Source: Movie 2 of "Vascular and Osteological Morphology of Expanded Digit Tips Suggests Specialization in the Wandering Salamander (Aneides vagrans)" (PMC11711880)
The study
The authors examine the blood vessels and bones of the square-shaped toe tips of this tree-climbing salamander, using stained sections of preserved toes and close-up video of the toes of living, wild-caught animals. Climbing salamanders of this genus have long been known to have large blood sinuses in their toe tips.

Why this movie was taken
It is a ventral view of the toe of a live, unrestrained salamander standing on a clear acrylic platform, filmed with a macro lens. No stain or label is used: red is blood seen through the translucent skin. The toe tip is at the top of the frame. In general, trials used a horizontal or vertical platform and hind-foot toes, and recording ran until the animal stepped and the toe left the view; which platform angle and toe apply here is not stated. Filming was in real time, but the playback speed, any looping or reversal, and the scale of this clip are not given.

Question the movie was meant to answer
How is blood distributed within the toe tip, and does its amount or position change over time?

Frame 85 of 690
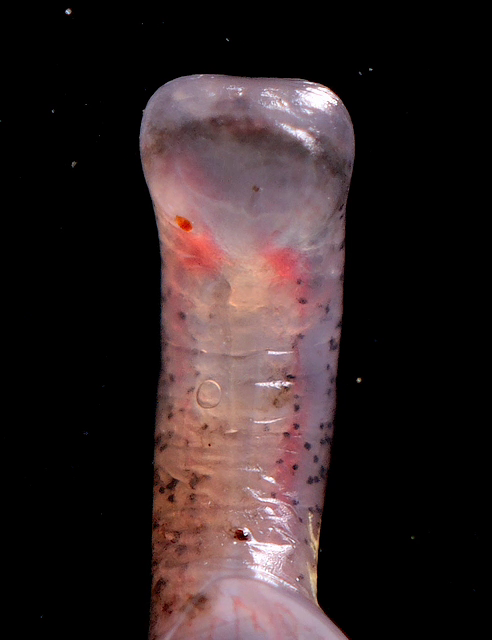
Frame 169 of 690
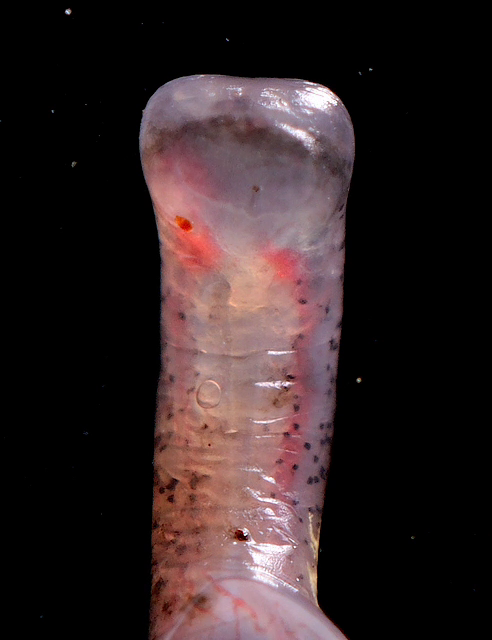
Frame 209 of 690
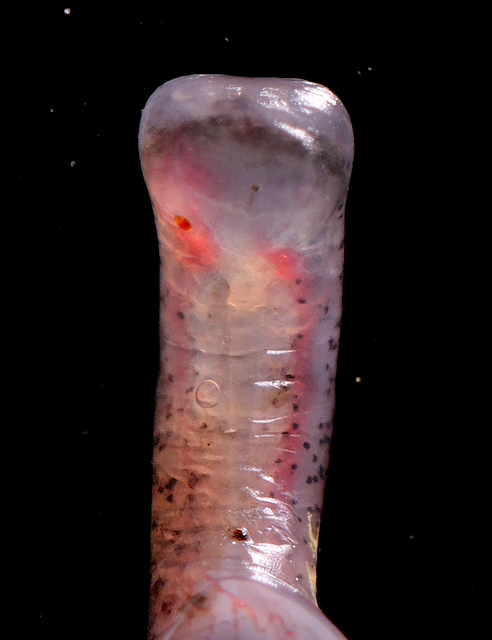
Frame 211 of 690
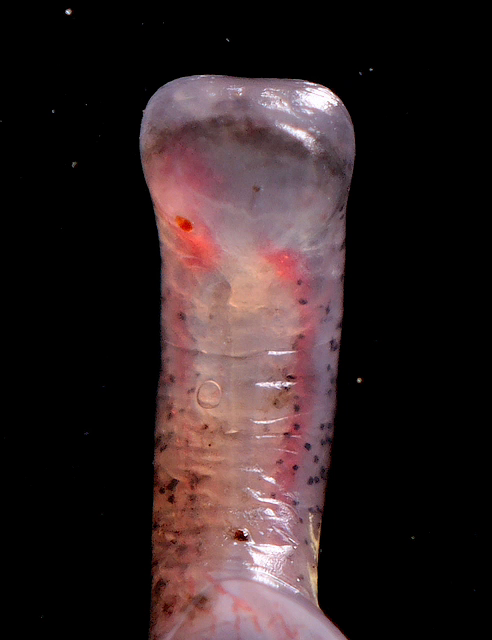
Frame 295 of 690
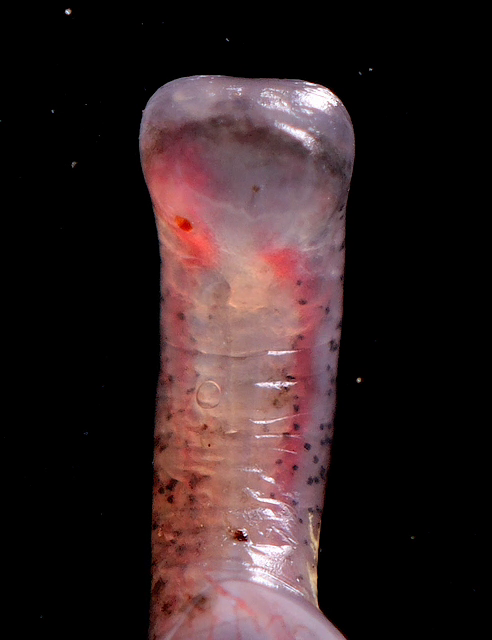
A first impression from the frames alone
The two sides of one toe pad fill at different times. Seen: the spot's side reddens from before 85 and clearly by 169. The opposite side begins only near 295 and becomes a broad blush by about 509, although both flanks carry blood toward the pad. Even when both are filled, they meet only faintly across the grey centre. Inference: the tip may hold two separately supplied or drained compartments, which would allow side-by-side control of stiffness or contact. Uneven load across the pad is the main alternative.

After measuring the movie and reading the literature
Two sides of a salamander toe redden sequentially
In one toe of a climbing salamander, filmed once, blood reddened one half of the pad long before the other, which fits the authors' own description of a blood sinus with two connected chambers; what delayed the second half was not tested.

What cannot be tested comes first. There is one toe and one filling event. No force or contact area was recorded, no edge was loaded on purpose, and this toe was not sectioned. The timing is seen; its cause is not.

The timing is real. As the toe stands on acrylic, the pad on the side of the orange spot reaches half its final redness at frame 227 and the opposite distal pad at frame 477. All 56 mirrored patches agree, with a median lag of 240 frames, and so do 3 of 3 colour measures. The patches overlap, so this remains one event. The pad moves less than half a pixel for about 350 frames.

The late side first pales slightly: 57 of 60 tiles fall, against 8 of 60 on the early side. Half of 16 rim tiles also fall, but by far less. Meanwhile the flank on the late side is already reddening. That does not localise the block to the pad, because the neck between flank and pad also pales and lags. On the early side the pad even reaches half-redness before its flank, so these times are not a simple order of supply.

Uneven load is my leading explanation, at about even odds. The late side fills fastest after the toe shifts backwards at frames 413-427, as the early side levels off. Against it, filling began near frame 280, before the main movement; every region stepped up in redness at the shift; and the neck lagged. A change in vessels or joint posture, or some flow across from the early side, remains possible: midline timing is intermediate.

Of two other movies, Movie 3 shows a steady inequality with a sharp midline edge, largely in a saturated channel; Movie 1 shows one side only. Neither tests a sequence.

The source paper holds most of the interpretation. Its sections show a septum dividing the sinus proximally and a single cavity at the tip. Its text reports unequal right and left chambers, a connecting channel, an apparent link with pressure, and possible control of stiffness and contact. Fully separate compartments are contradicted. Its redness plot pools the whole tip, and no image I opened gives the timing of each side. Sequential filling of frog toe sinuses is cited there from Krogh and colleagues, unread here.

What is left as new is a measured lag, with slight paling on the late side, in one toe. Imaging contact force under both halves of many toes would separate load from vessel control.

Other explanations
1. Supply or drainage of each side altered in its vessels or at the joint (vessel tone, valve, or kinking by posture), about 0.28. For: the right flank reddens early (t10 33-105) while neck and base pale and lag (t10 241-287), placing the hold-up near the neck. Against: no controlling structure is shown; the red flank may be vein rather than artery.
2. Blood crosses from left to right chamber, about 0.15. For: the paper states two-way flow citing Movie S2; midline half-rise times (about 310-420) lie between the sides; upper centre starts earlier (t10 231) than the right distal pad (283). Against: the midline never gets as red as either side and the right fills from its base outward. Scattered light can mimic intermediate timing.
3. Tilt, glare or lighting only, about 0.05. Against: pad nearly still for 350 frames while one side reddens about threefold; same order in 3 of 3 colour measures.
4. One fully free sinus, no partition, about 0.02. Against: septum in sections.
The grey centre is not decisive, since tissue can hide blood. It stays less red as the toe lifts.

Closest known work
Nearest, opened: PMC11711880 (the source). Same: divided but connected chambers, unequal chamber filling, link to pressure, control hypothesis. Left as new: the measured side-to-side lag and the slight right-side paling in one toe.
PMC6131963 (opened, passages): tree-frog pad divided by a septum, but distal/proximal and holding lymph and glands.
PMC6107968 (opened, passages): blood pressure might alter pad stiffness; no paired chambers in the passages read.
PMC13286359 (opened, passages): my word search found only the reference to Raygoza & Staub 2025 on A. lugubris, which I did not open.
Cited in the source, not opened: Ritter & Miller 1899 (sinus on each side of each toe), Diefenbacher 2008b, Russell 1981, Krogh 1922 (sequential filling and draining of toe sinuses in some frogs).

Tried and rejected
Drift or camera motion. One choice of region or midline. One choice of colour measure. Late arrival along the right flank: the flank itself is not late, but my earlier inference that only the pad holds blood back is withdrawn, because the neck also lags. Residual left-right correlation as a test of common supply: 0.05 to 0.76 across windows, no steady period, uninformative. Right-rim tracking as a load measure (includes a highlight). Fixed boxes after frame ~630 (the toe moves through them).

